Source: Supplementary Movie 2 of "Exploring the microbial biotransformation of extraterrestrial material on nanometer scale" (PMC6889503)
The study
The authors grow the metal-oxidising, heat- and acid-loving archaeon Metallosphaera sedula (strain DSMZ 5348) on a ground stony meteorite, NWA 1172, or on the terrestrial copper-iron sulfide ore chalcopyrite. They examine its growth and its interactions with the mineral.

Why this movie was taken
It shows cells from the chalcopyrite culture, the comparison for a companion movie of meteorite-grown cells. Chalcopyrite was the sole energy source and cultures were grown at 73 °C, pH 2; the temperature during filming is not clearly stated. Cells were stained by a modified DAPI procedure (DAPI is a fluorescent DNA dye) and filmed by epifluorescence (excitation 377/50 nm, emission 447/60 nm) on a Nikon Eclipse 50i with a ProgRes MF cool camera. Single greyscale panel with black side bars; bright means DAPI-filter signal. The paper does not identify individual spots or rings. Scale bar 10 µm. No clock is printed in the frames supplied; frame interval and duration are not stated. About 267 of 582 frames are distinct, so many are repeats.

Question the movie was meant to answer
What is the movement behaviour, if any, of M. sedula cells grown on chalcopyrite?

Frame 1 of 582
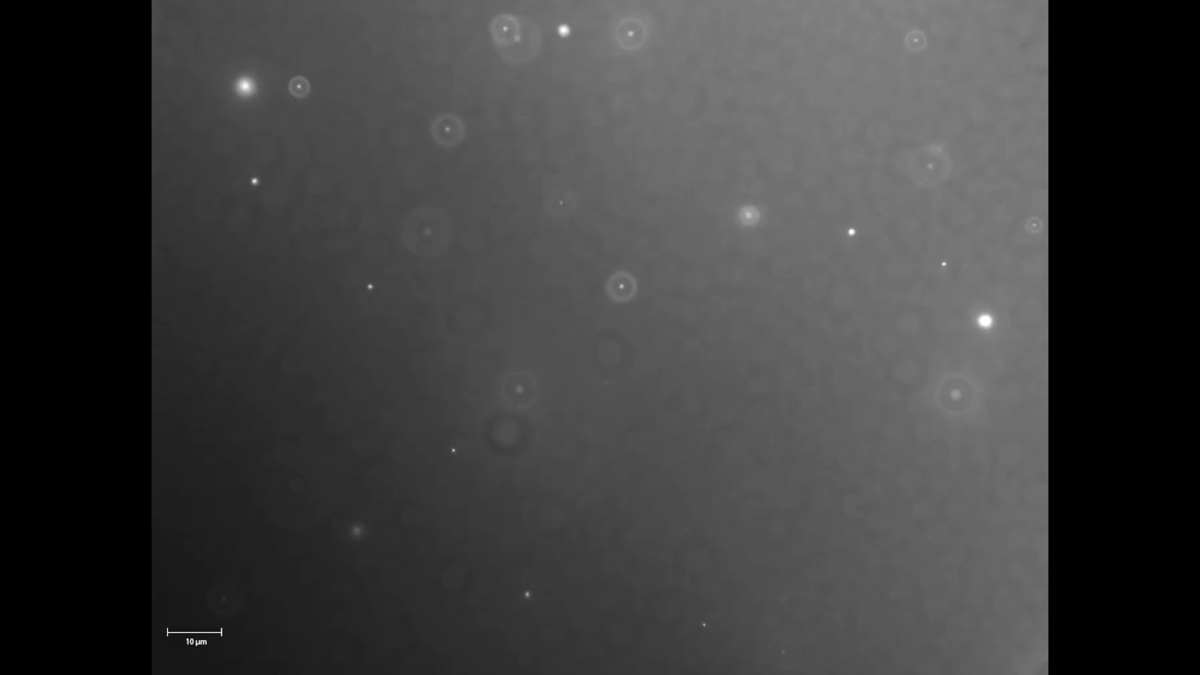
Metallosphaera sedula is a roughly 1 µm, regular to slightly irregular coccus that lives by oxidising minerals. From other work, membrane-bound oxidases strip electrons from iron(II) and reduced sulfur and pass them to oxygen; the proton flow this sustains powers ATP synthesis and CO₂ fixation. Here chalcopyrite supplied those electrons, so reaching or holding on to a grain matters to the cell. Related Sulfolobales swim with archaella, rotary filaments driven by ATP, and attach with pili; M. sedula itself has been described with pilus-like structures and a wiggling of cells along ore [PMC6614383]. The movie asks whether chalcopyrite-grown cells travel actively, wiggle on a surface, merely jitter by Brownian motion, or stay put. A cell this small diffuses visibly without any motor, so only sustained, directed paths independent of neighbours would argue for swimming.

At this moment the DAPI-stained population is sparse and mostly dispersed, with about two dozen separate signals and no large aggregate or obvious mineral grain to wiggle on. The sharpest points are about the size of single cocci, and DAPI probably marks their DNA, though dye-bound mineral particles could look similar. The ringed spots are probably cells above or below focus, not cells with halos, which suggests a suspension with depth. The largest bright spots could be clumps or glare. DAPI signal alone does not show that a cell is alive, and one frame cannot show movement.

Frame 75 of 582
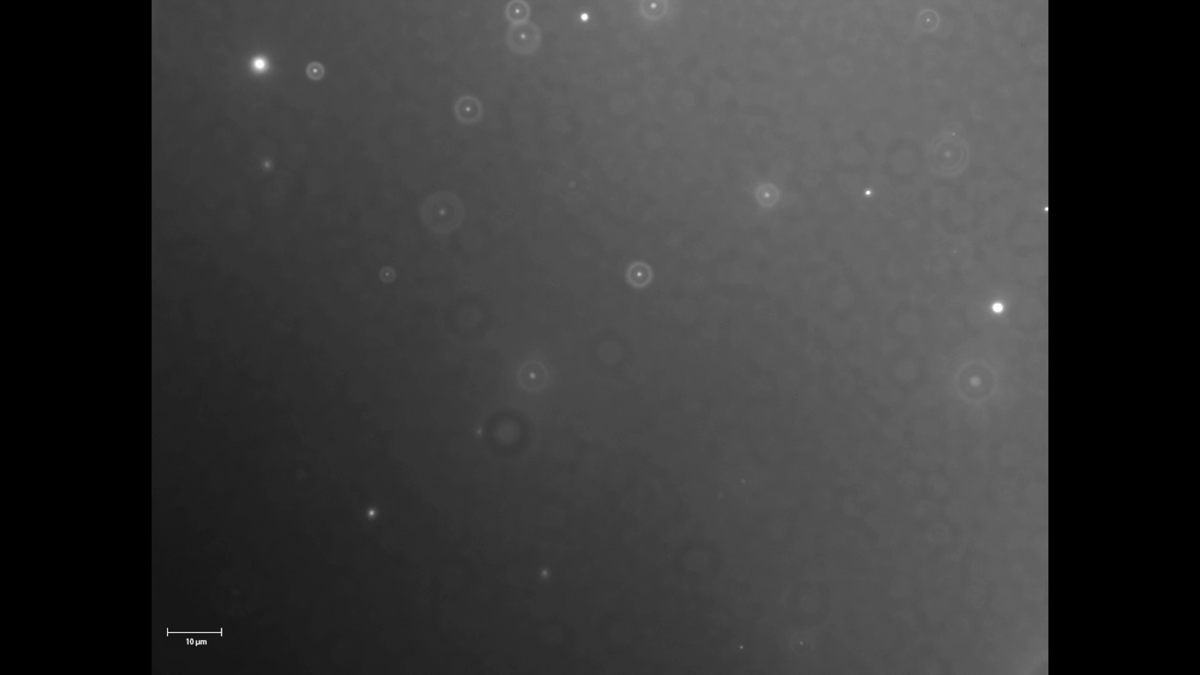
The cells are mostly being carried along together, not travelling on courses of their own. Nearly every DAPI-stained body, bright or faint, in focus or not, shifts in the same diagonal direction, most by about 3.5 to 5 µm, while dark rings that probably belong to the optics stay put. Fluid flow or stage drift would do this; two dozen independent archaellar motors would not.

On top of this drift, individual paths differ by roughly a micrometre, and several small bodies turn from sharp points to rings or back as they change depth. Both fit Brownian motion of unattached cocci and support the earlier reading of a suspension. Two overlapping bodies near the field edge also slide apart, so they were probably at different depths, not joined or dividing.

One compact body deserves watching: it gains almost steadily on its neighbours, by nearly 4 µm, three to four times the usual scatter. It stays sharp throughout, and other sharp bodies, probably at about the same depth, keep to the shared pace, so faster flow at its depth is a weak explanation. A short spell of swimming could explain the gain, but so could a rare diffusive excursion of a small, mobile body. Without a clock, its speed cannot decide between them.

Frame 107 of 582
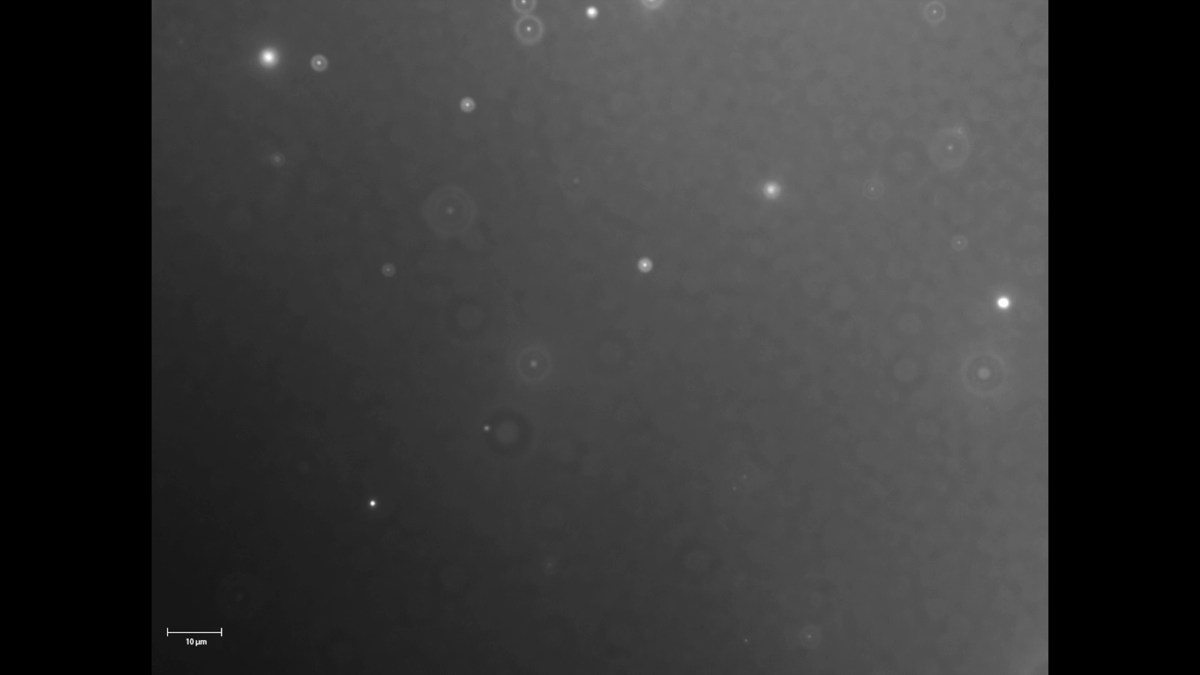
The DAPI-stained bodies, probably mostly *M. sedula* cells, are still drifting together, with each one wandering a little on its own. Tracked bodies shift about 1.5 µm on average, in the same diagonal direction as before, while individual paths depart from that by up to about 1 µm. No body I can follow pulls far ahead of its neighbours, so this interval does not strengthen the case for swimming.

Depth changes are more individual. One sharp body blurs within a few frames, then persists as a faint ring, so it probably left the focal plane and did not lose its DNA or dye. Several ringed bodies contract toward compact spots, while other large rings stay wide or spread. Among the small blurred bodies, some sharpen as others fade. A single focus shift would not easily explain all of these, but free cocci diffusing at different depths would. Bodies that both drift and change depth are unlikely to be fixed to the glass, though short or weak archaellar propulsion cannot be excluded.

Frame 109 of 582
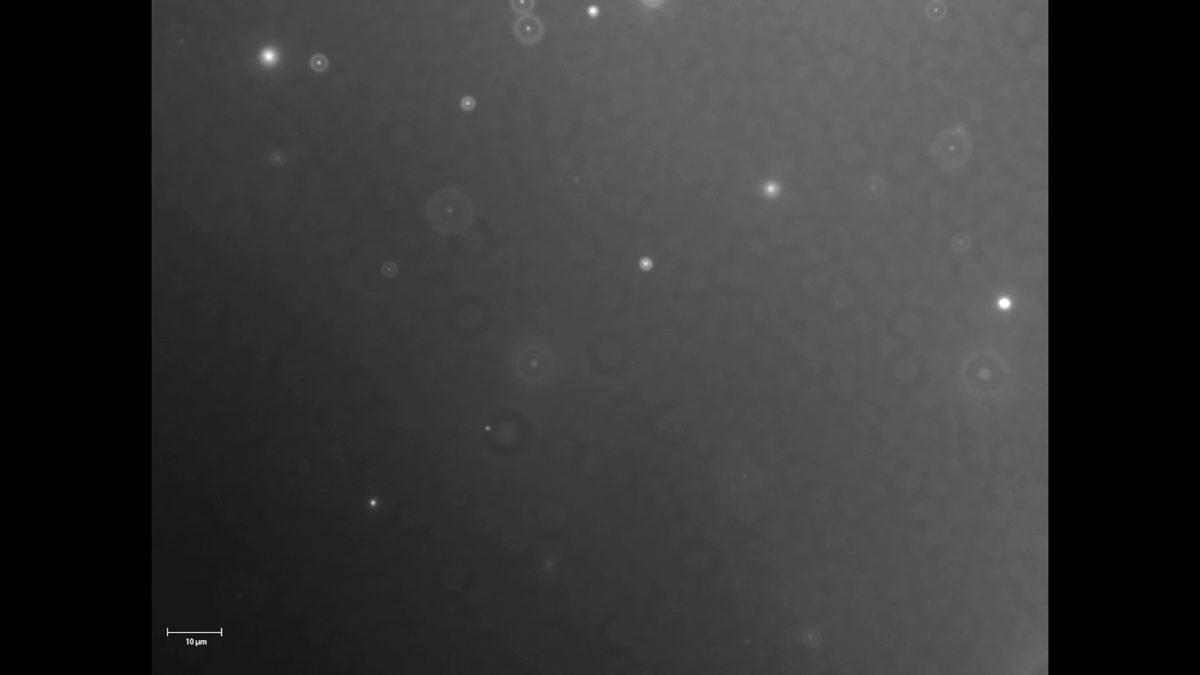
Little changes here: the probable *M. sedula* cells are still suspended and passively carried. Bodies I can follow shift by 0.4 µm or less, and many by about 0.2 µm, with a bias in the earlier direction only for some. The interval holds only one new image, so these are single steps, well within reach of drift plus Brownian motion, and none reveals an archaellar motor.

The clearest changes are in focus. A sharp, isolated body at lower left dims by about a third, and a small compact body at mid-left opens into a ring; another small bright body near the upper edge also starts to open. Each probably moved slightly off the focal plane, since fading of the dye or loss of DNA should not spread the signal. Meanwhile, one wide, faint ring tightens and two bright bodies sharpen a little.

These changes call for a caution on my last note: a small focus shift could sharpen cells on one side of the plane while blurring those on the other, so depth changes alone do not prove that each cell is moving independently.

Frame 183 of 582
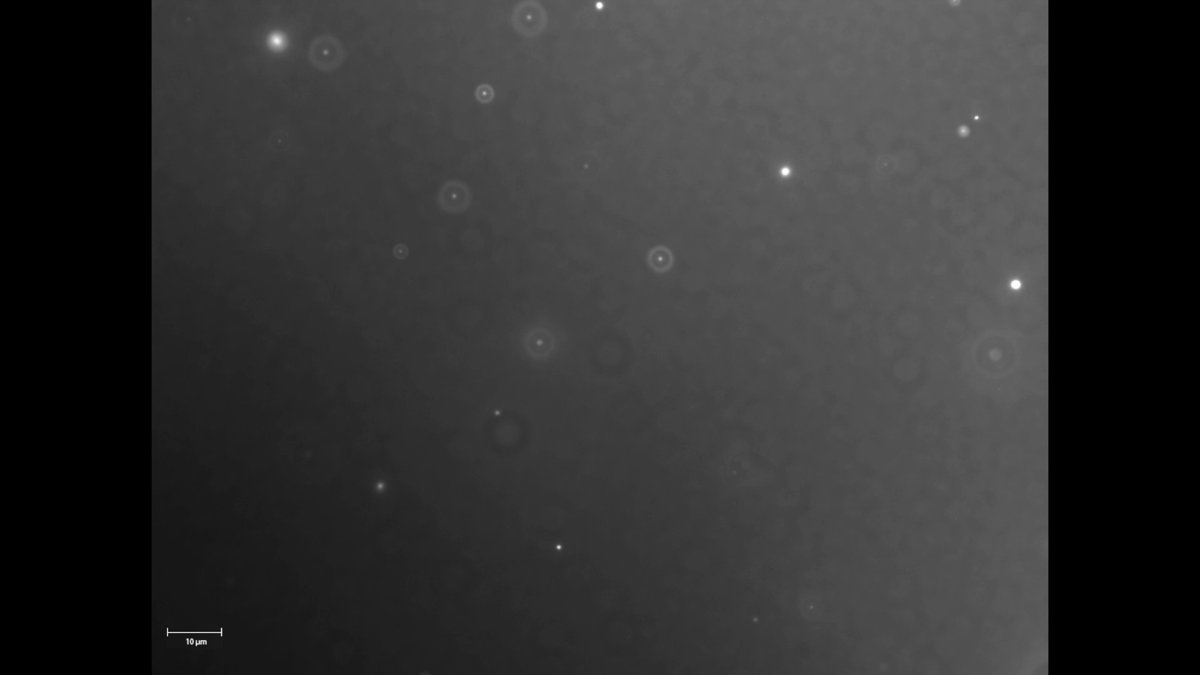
The probable *M. sedula* cells continue to drift as a suspension, and this interval makes independent motion in depth more convincing. Bodies I can follow shift roughly 2 to 4 µm along much the same diagonal, with individual paths differing by about 1 to 2 µm and none making a sustained run of its own.

Depth changes now answer much of my last caution. One mid-field body opens from a compact spot into a ring, while a ringed body nearer the right side closes into a spot; if rings mark one side of focus, these two moved in opposite directions. A small body sharpens and then rings again, whereas a neighbour of that ringed body sharpens over the same period but stays sharp. A uniform focus shift would not easily do this, but Brownian cocci would. Those two neighbours remain about 3.5 µm apart, too far for a dividing pair, so shared flow probably keeps them together. Weak archaellar swimming remains possible but is not needed.

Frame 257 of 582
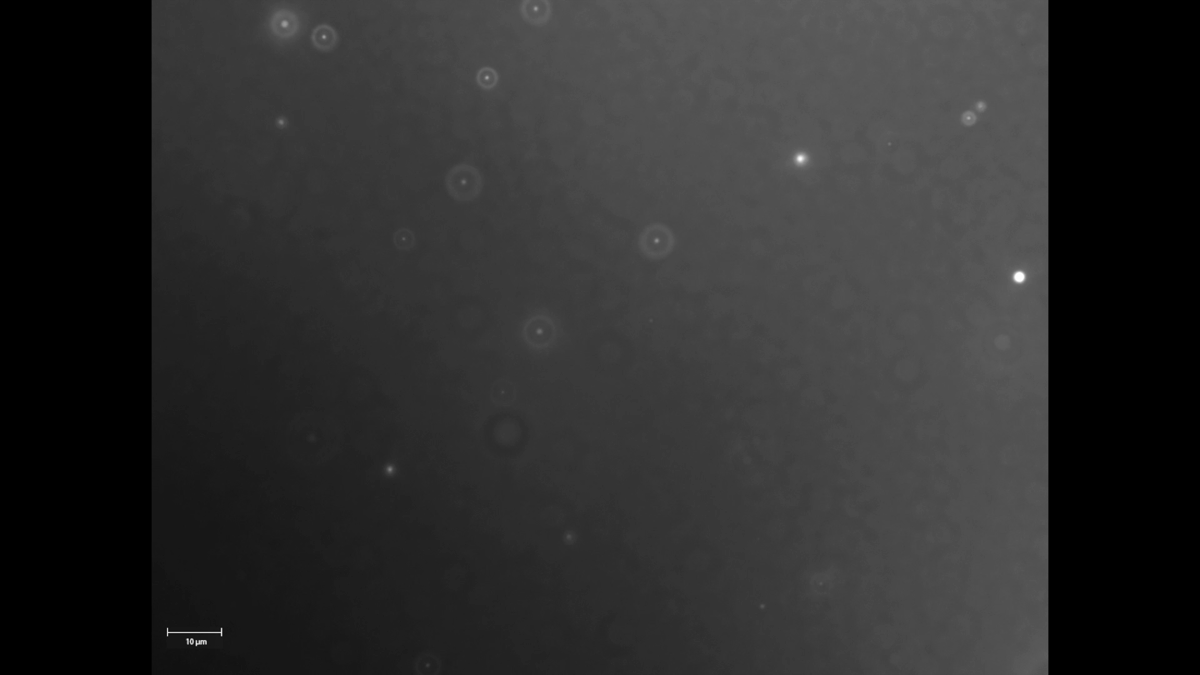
The probable *M. sedula* cells are still carried together, now mainly along the vertical part of the earlier diagonal. Most shift 2 to 4 µm; one sharp body leaves across the leading edge as another comes into view at the trailing edge, as flow or stage drift predicts. One bright body moves sideways fairly steadily, about 2 µm beyond the average, but no further than random departures seen before.

Motion in depth now shows reversals. One ringed cell closes to a sharp point and then opens again, and a lower-left body blurs and then resharpens, while other bodies change in different senses. Such back-and-forth wandering fits Brownian cocci better than settling or persistent archaellar swimming.

The neighbouring pair stays about 3 to 4 µm apart but changes orientation and focus separately. Shared flow may suffice, though their lasting closeness makes a flexible link, perhaps unseen pili or extracellular material, possible. DAPI would not show pili, so that remains a guess.

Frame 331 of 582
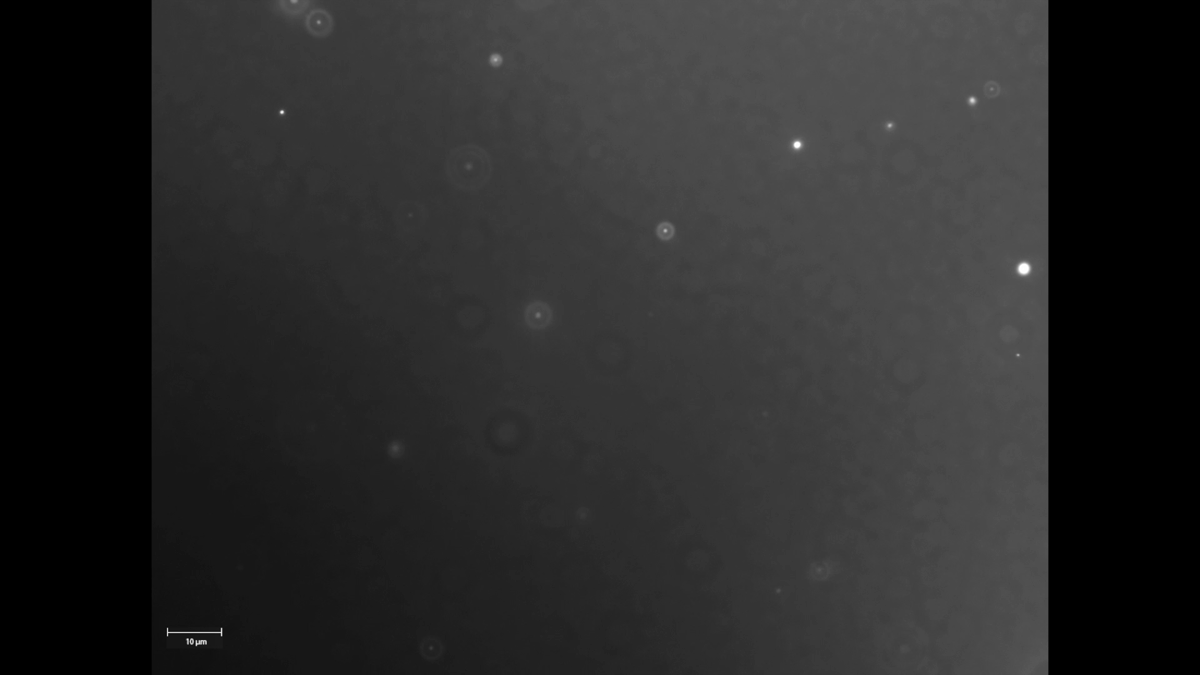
The probable *M. sedula* cells are still drifting together at about the earlier pace, mostly 2 to 4.5 µm, with individual departures of about 1 to 2 µm. One small, faint body moves furthest sideways while the brightest, largest one lags; smaller particles diffuse further, but depth-dependent flow could add to this. Nothing makes a sustained run.

The neighbouring pair gives the clearest evidence yet of independent motion in depth. While one cell blurs the other sharpens, then they swap, with the second finally opening into a ring, so a focus shift cannot account for both. Their separation dips to about 3 µm, then widens to just over 4 µm while they keep changing depth separately. That rules out a short, rigid bridge and makes my suggested tether less necessary, though a loose one could still give way like this.

Elsewhere a faint ringed body closes to a brighter spot, and a tiny point appears inside the field, both probably entering focus, not newly stained.

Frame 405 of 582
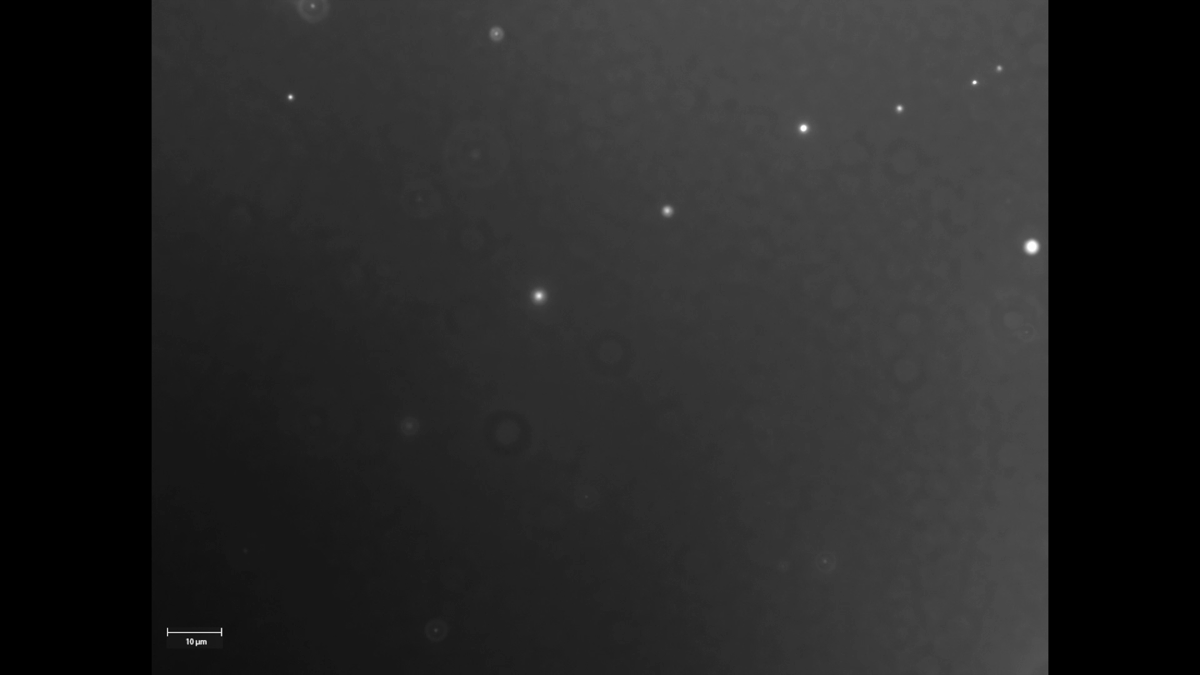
The probable *M. sedula* cells remain in passive suspension, with most carried another 3 to 5 µm along the shared course and individual paths departing by up to about 2 µm. The brightest, largest body now moves slightly more than average, so its earlier lag was probably not a lasting effect of size or depth, but wandering or variable flow.

Two cells beside each other rise and fall in focus out of step: the brighter one blurs as its neighbour sharpens, then it resharpens while the neighbour softens. Elsewhere two ringed mid-field bodies close to compact spots, while a ring nearer the upper left widens and a tiny point by the right edge fades into a faint ring. A single focus change cannot produce all this, but Brownian cocci would.

The close pair widens early to just over 5 µm, then roughly holds, and its ringed member abruptly sharpens late. Their growing separation further weakens the tether idea. Nothing resembles sustained archaellar swimming.

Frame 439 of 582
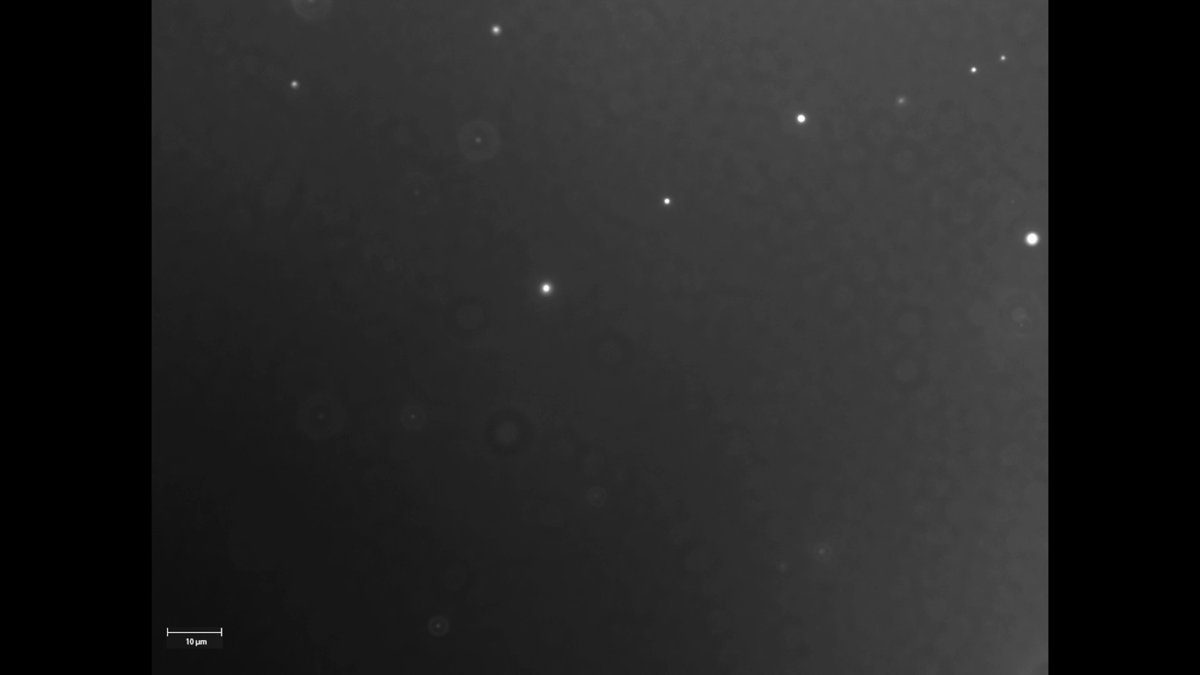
The probable *M. sedula* cells are still being carried as a suspension at about the earlier pace per frame, with most shifting 1 to 3 µm along the vertical part of the shared course. One faint lower-middle body instead moves about 2 µm sideways in small steps, hardly joining the drift. That gradual path would suit weak swimming, but it is no larger than earlier random departures and could also reflect slower flow at its depth.

Two neighbouring cells sharpen together early, then part company: the mid-field one stays sharp, while the one nearer the upper right blurs late. Several other bodies tighten toward compact spots, so a small shared focus shift may contribute, but it would not explain that split, which fits separate Brownian motion in depth. A wide, faint ring emerges at lower left, probably a cell approaching focus from well outside it.

The loosened pair now lies between 5 and 6 µm apart, so a tether remains unnecessary.

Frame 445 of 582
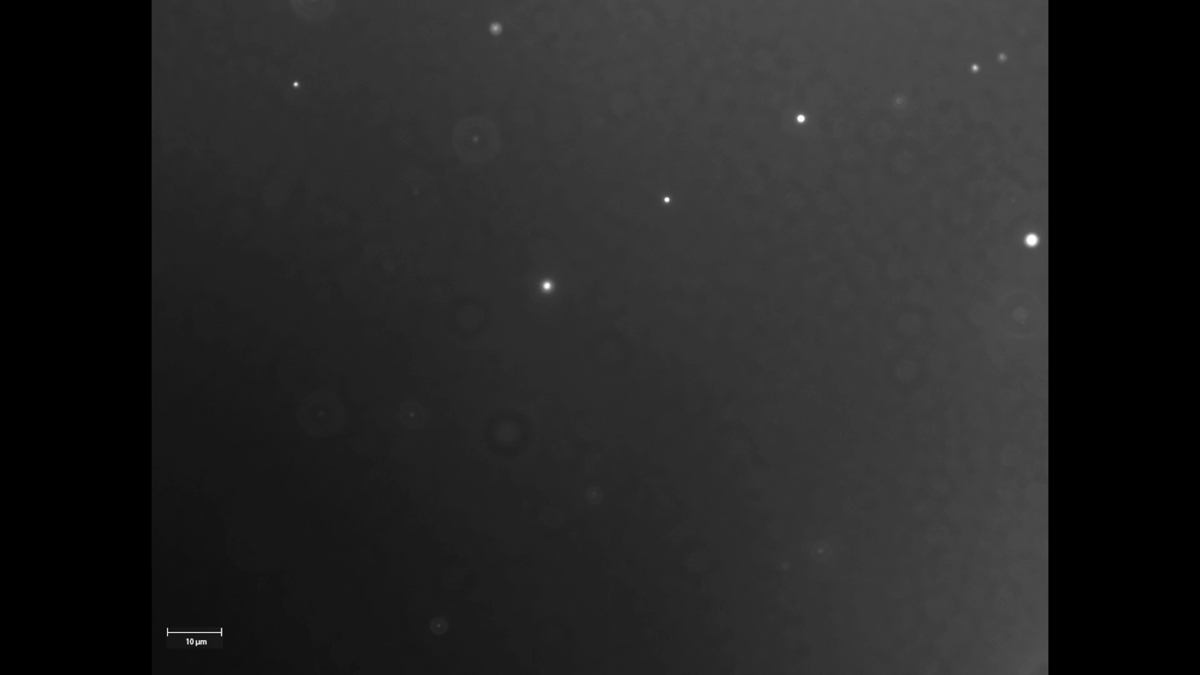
The probable *M. sedula* cells barely travel over this short interval: most shift no more than about 0.5 µm, with weak upward drift and small sideways steps. This is within reach of the earlier drift plus Brownian motion, and none of the cells I can follow darts away under archaellar power.

Depth is where they change most. In the loosened pair near the upper right, the outer cell blurs first while its neighbour stays sharp; the neighbour softens only in the last two frames. The pair remains a little over 5 µm apart. A fainter body beside them and a bright one near the upper edge also spread, whereas the small upper-left cell sharpens and the mid-field cells hold steady. So many bodies blurring together could include a small focus shift, but the staggered timing in the pair better fits separate diffusion of unattached cocci. The dimming is therefore probably loss of focus, not loss of dye or DNA.

